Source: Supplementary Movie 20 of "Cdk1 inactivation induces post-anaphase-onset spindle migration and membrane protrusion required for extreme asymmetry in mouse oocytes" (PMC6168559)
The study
The authors film live, denuded mouse oocytes in the first meiotic division, using inhibitors and knockdown to study how the cell-cycle kinase Cdk1, the spindle and actin relate to changes in cell shape and to polar body formation.

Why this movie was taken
It belongs to a set in which oocytes were given the Cdk1 inhibitor flavopiridol about 2-3 h after germinal vesicle breakdown (GVBD), before spindles normally move to the cortex. One oocyte is shown. Green should be the spindle (SiR-Tubulin) and red the chromosomes (H2B-RFP), as in the companion movies; overlap looks yellow. Fluorescence is a maximum projection of a stack about 50 µm deep (3.5 µm steps), merged with brightfield, which shows the oocyte outline. Frames are 5 min apart; the printed clock (hh:mm) runs 00:00 to 02:10. Its zero point is not certain (probably the start of treatment or imaging). No scale bar is known.

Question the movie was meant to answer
After early Cdk1 inhibition, what happens to the spindle, the chromosomes and the oocyte outline over time, and how do they relate to each other?

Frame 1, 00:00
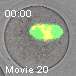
The mouse oocyte is in meiosis I, a division built to be very unequal. After GVBD, Cdk1-cyclin B drives chromosome condensation and assembly of an acentrosomal spindle, with microtubules sorted into two poles by motors and microtubule-organising centres. In other work, an actin network then moves the spindle to the cortex over several hours. APC/C activation later destroys cyclin B and securin, Cdk1 activity falls, homologues separate and a small polar body is pinched off. Flavopiridol imposes the Cdk1 drop early, so the experiment asks which exit events follow from that drop alone, and whether the cortex responds according to where the spindle and chromatin lie.

For now the oocyte still looks like an M-phase cell. SiR-Tubulin shows a compact bipolar spindle about half the cell's diameter long. H2B-RFP chromosomes lie mostly across its middle, but a group trails along one side toward the inner pole, so congression is incomplete and there is no sign of anaphase. The spindle is already off-centre, its outer pole pointing at the nearby cortex; perhaps the nucleus was eccentric, and depth is hidden in the projection. The outline is smooth and almost circular, so the cortex shows no bulge or furrow yet.

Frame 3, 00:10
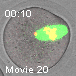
The oocyte has begun changing shape around its off-centre spindle, while the spindle moves bodily toward the nearby cortex. The round outline flattens on both flanks of the outer pole, more sharply on one, giving a blunt cone that points along the spindle. Both poles advance together by nearly a tenth of the oocyte's diameter, faster in the second five minutes. The gap ahead of the outer pole falls by more than half even though the cortex there bulges slightly outward. Spindle length hardly changes, so this is transport, not anaphase elongation.

In other work, migration before anaphase takes hours, but spindles speed up about eightfold just after anaphase onset and push out a protrusion (PMC7341875). The movement here is closer to that fast phase, without an anaphase. Falling Cdk1 probably also releases RhoA-myosin II contractility, as it does in starfish oocytes (PMC5636809); if the flanks tighten more than the cortex facing the spindle, cytoplasm and spindle would be squeezed that way. Direct actin pulling or pushing is also possible, and since shape change and movement progress together, the frames don't show which drives which.

Most trailing chromosomes have drawn toward the middle group, but one H2B-RFP mass, probably a bivalent, sits stranded at the inner pole's tip. No homologue separation is visible.

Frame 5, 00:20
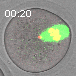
The spindle has reached the cortex, and its transport gives way to slight shortening as the cell's contraction eases. The outer pole stays almost level with the neighbouring cortex and grows blunter, fitting its curve, while the inner pole keeps advancing, mostly in the first five minutes. The spindle ends up roughly a tenth shorter, opposite to anaphase elongation. Compression against the cortex, tilt out of plane, or microtubule loss as Cdk1 falls could each explain this; Cdk1 phosphorylation of kinesin-5, for example, strengthens its binding to spindles in Xenopus extract (PMC2592692).

The flattened flanks are still clear at 00:15. By 00:20 the milder flank has regained most of its curve, but the more sharply flattened one is only partly recovered, suggesting that actomyosin tension has dropped without ending. The spindle does not drift back as the flanks ease; remaining tension could still hold it, and cortical attachment is possible but unproven.

The main chromosomes pack more tightly across the spindle's middle, without visible homologue separation. The stranded mass still rides the inner pole, now more narrowly tapered.

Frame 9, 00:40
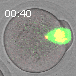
The oocyte has started a polar-body-like protrusion, with furrowing beginning before any visible homologue separation. The cortex is still slightly flattened on one flank at 00:25; by 00:30 both flanks flatten again, so the earlier contraction paused rather than ended. One flank notches at 00:35, and by 00:40 both are indented around a wide dome holding the spindle's outer half, while the rest of the cell rounds up. This localised response fits RhoA-myosin II tightening a ring around softer cortex, with Ran-GTP from nearby chromatin and central-spindle signals such as Ect2 as candidate cues. The spindle itself could also be pushing: in normal divisions, protrusion is attributed to the anaphase spindle migrating into the membrane (PMC7341875). The frames don't separate these.

The spindle shortens by nearly a fifth at almost constant width. Its inner pole advances about a tenth of the oocyte's diameter while the outer pole advances much less, and it turns to face the cortex more squarely. Microtubule loss as Cdk1 falls is plausible, though tilt could contribute. The main chromosomes remain one mass with a finger toward the outer pole, perhaps one bivalent shifting, and the stranded mass stays at the inner pole.

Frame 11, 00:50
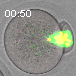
The cortex is marking off a polar-body-like lobe around a spindle that has not gone through a normal anaphase, but it is not yet pinching the lobe off. The shallow dome becomes sharply bounded: from 00:45 a dark boundary crosses its whole base, even where tubulin lies over it, and darkens by 00:50 while the oocyte body rounds up. The base stays nearly half the oocyte's diameter wide, almost twice the spindle's width. A contracting actomyosin ring could deepen this boundary, though part of it could be the lobe overlapping the oocyte. Tubulin and chromatin both cross it, so the lobe remains connected.

The H2B-RFP chromosomes begin to spread outward: the finger seen earlier broadens by 00:45, and by 00:50 several clumps, about a third of the chromatin area, lie on the lobe side. The rest stays inside the oocyte or across the base, and the stranded mass remains at the inner pole. The clumps could be separated homologues or whole bivalents displaced by residual microtubule forces; the projection cannot tell. The spindle does not elongate, arguing against normal anaphase B. The cortex therefore appears to begin division before chromosomes are cleanly partitioned, risking missegregation.

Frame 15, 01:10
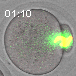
The oocyte is losing its ordered spindle while the polar-body-like lobe persists, so cortical division and chromosome segregation have come apart. At 01:00 spindle and chromatin briefly form a narrower, longer bar through the lobe's base, the chromosome mass about a third thinner than at 00:50. It broadens again by 01:05, so a squeeze at the base or a turn of a flat mass fits better than anaphase. By 01:10 the tapered inner pole has become a loose haze of tubulin, mostly after 01:00, which fits microtubule unfocusing as M-phase phosphorylation falls. The stronger tubulin signal at the base coincides with the dark boundary in brightfield, so it is not good evidence for a central spindle.

The chromosomes shift outward until just over half of the H2B-RFP mass lies in the lobe at 01:05, then change orientation, yet at 01:10 they still form one bent mass through the base. The outer clumps have merged with it, weakening the idea that they were cleanly separated homologues. Securin may still restrain separase, since in mouse oocytes it can do so without cyclin B1-Cdk1 (PMC12017502), though this is untested here. The stranded mass moves toward the others and is no longer distinct at 01:10.

The lobe becomes slightly smaller, but its base does not steadily narrow. Chromatin may obstruct closure, or the ring may be weakening.

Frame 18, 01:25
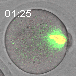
The oocyte is taking back its polar-body-like lobe, and the chromosomes with it, so this attempt at division is failing. The H2B-RFP mass draws inward in two steps: about half the distance by 01:15, when it still spans the base, and most of the rest between 01:20 and 01:25. The lobe collapses during that second step as the oocyte's boundary moves outward past the chromatin, and its base falls to about half its 01:10 width. By 01:25 all visible chromosomes lie inside a nearly round cell, under a small cap without obvious tubulin or chromatin.

This supports a weakening ring: as RhoA-myosin II tension falls, lobe cytoplasm probably flows back into the oocyte, carrying the chromosomes, although the opening itself is not visible. Lost central-spindle signalling could contribute, as could residual microtubule pulling. Whether the cap is still connected is unclear.

The chromosomes remain one elongated mass with no separated sets, consistent with homologues staying linked. Tubulin surrounds them as a broad, poleless cloud, so microtubules persist near chromatin after bipolar order is lost.

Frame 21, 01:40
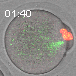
The oocyte has lost most of its spindle microtubules, while its lobe re-expands and the chromosomes move outward into it. The small cap is already wider at 01:30, before any chromatin crosses the boundary, and its base nearly doubles by 01:40. From 01:30 the tubulin cloud slips off one side of the H2B-RFP mass; by 01:40, after a steep drop in the last five minutes, only a small streak remains in the oocyte beside the lobe's base, almost entirely off the chromatin. Low Cdk1 may be weakening chromatin-driven microtubule assembly. The streak could be a central-spindle remnant, but that is a guess.

Chromatin that moves outward as its microtubules vanish is unlikely to be pulled by a spindle. Renewed cortical contraction or relaxation of the cap's cortex could draw cytoplasm into the lobe and carry it. Actin-driven streaming is another candidate: in activated metaphase II oocytes, chromatin clusters detached by low nocodazole move back toward the cortical protrusion (PMC8448345). A turn of the oocyte could exaggerate both the widening and the outward movement.

The retraction noted at 01:25 was therefore not final. The chromosomes still form one mass, without visible partitioning.

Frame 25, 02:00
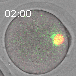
The oocyte takes its lobe back a second time, and microtubules return to the chromosomes as it does so. The last tubulin streak is gone by 01:45, when the lobe is sharply bounded and holds most of the chromatin. At 01:50 tubulin is still almost absent, but the boundary across the lobe's base is already fading. At 01:55 tubulin overlaps the H2B-RFP mass, which is drawing inward as one side of the base opens. By 02:00 the lobe is a low bulge and the chromatin lies well inside the oocyte, with tubulin capping its inner side. Chromatin can therefore still support some microtubule assembly, so any block is incomplete.

Loss with protrusion and return with retraction could suggest linked cycles, since depolymerising microtubules can release GEF-H1 to activate RhoA in other cells. However, the first lobe formed and collapsed with tubulin still abundant, and here the boundary fades before tubulin returns. The lobe may simply supply little tubulin. Relaxation backflow or new microtubules could carry chromatin inward.

The unpartitioned chromatin rounds into a smooth ball, possibly from compaction and early nuclear reassembly, though an end-on view could contribute and no envelope is marked.

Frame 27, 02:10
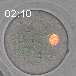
The oocyte has undone its attempted polar body and ends the movie as one nearly round cell with all its visible chromatin inside. The low bulge is mostly gone by 02:05, and only a tiny cortical nub remains at 02:10, perhaps a remnant of the lobe. This fits collapse of actomyosin tension before the ring sealed.

The microtubules are lost again: the tubulin cap shrinks to a fan on one side of the chromatin, then disappears by 02:10, leaving at most weak signal over the H2B-RFP mass. Because this loss accompanies retraction, it weakens my suggestion of linked microtubule-cortex cycles. The chromatin keeps moving inward, more slowly, as the fan disappears, so microtubule pulling is unlikely to explain it all; cytoplasmic backflow or actin could contribute.

The chromatin stays one compact oval, without visible swelling, so nuclear reassembly remains unproven. In this oocyte, early Cdk1 inhibition was followed by polarised contraction and spindle disassembly, but not visible homologue partitioning or lasting cytokinesis.

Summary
In mouse meiosis I, Cdk1 maintains condensed chromosomes and a bipolar spindle; its fall normally accompanies homologue separation, fast spindle movement into the cortex and closure of an actomyosin ring around a small polar body. Here flavopiridol imposes that fall early. At 00:00 the oocyte is round, with an off-centre spindle and incompletely congressed chromosomes. By 00:10 its flanks flatten into a cone as the spindle moves toward the nearby cortex, which it reaches by about 00:20. The contraction eases, then resumes at 00:30, and by 00:50 the cortex has formed a bounded lobe around the outer spindle, on a base nearly half the oocyte's diameter wide. The spindle shortens at almost constant width, then loses its poles by 01:10, with chromatin spanning the lobe's base. The lobe largely retracts by 01:25, widens again from 01:30, takes up most of the chromatin by 01:45 as tubulin disappears, and retracts again from 01:55. Tubulin briefly returns at 01:55-02:00. At 02:10 the oocyte is nearly round, with one compact chromatin mass inside and no organised spindle. Actomyosin was not labelled, so its role is inferred.

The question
The movie answers this partly. The sequence is clear: polarised shape change and spindle movement (00:00-00:20), lobe formation (00:30-00:50), spindle disassembly (00:50-01:10), then failed cytokinesis (01:15-02:10). Deformation is centred on the cortex nearest the spindle and chromosomes. The second lobe begins under a poleless tubulin cloud and persists at 01:45-01:50 with almost none, so a bipolar spindle is not needed at that stage; in activated metaphase II eggs, too, the chromosome-induced cap protrudes after nocodazole (PMC3179692). No separated chromosome sets appear, though the projection cannot resolve homologues. Cause remains open: shape change and spindle movement progress together, spindle and chromatin start in the same place, and the spindle may itself push out the first lobe. The retraction need not be typical: in the companion oocyte given flavopiridol at 4 h after GVBD, the lobe persists to that movie's end, with chromatin on both sides of its neck. One oocyte, without a matched control or Cdk1 readout, cannot show that Cdk1 loss is responsible; flavopiridol also inhibits other CDKs.

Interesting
1. The lobe forms, retracts and re-forms before its final collapse, and its base never narrows steadily while the lobe is full. The ring may never stabilise, perhaps because chromatin blocks the base or central-spindle signals are missing. The two rounds are fairly certain, although oocyte rotation could exaggerate the second; the mechanism is a guess. Imaging active RhoA, myosin II and anillin, with membrane-marked 3D stacks, would test it.

2. Chromatin moves outward at 01:30-01:40 as tubulin leaves it, into a lobe that has already begun to widen. Cortical contraction or actin-driven streaming could carry it; detached chromatin moves toward the protrusion in activated metaphase II oocytes (PMC8448345). I am moderately confident that a spindle is not pulling it. Tracking cytoplasmic particles while acutely inhibiting Arp2/3 or myosin II, and separately adding nocodazole, would distinguish these.

3. Tubulin nearly vanishes by 01:45, returns beside the chromatin by 02:00, then is lost by 02:10. Access to oocyte cytoplasm may briefly restore assembly. The signal change is clear, but its cause is uncertain, and SiR-Tubulin can itself affect microtubules. EB3 imaging with a Cdk1 activity sensor, plus RanT24N to block Ran-dependent assembly, would test this.

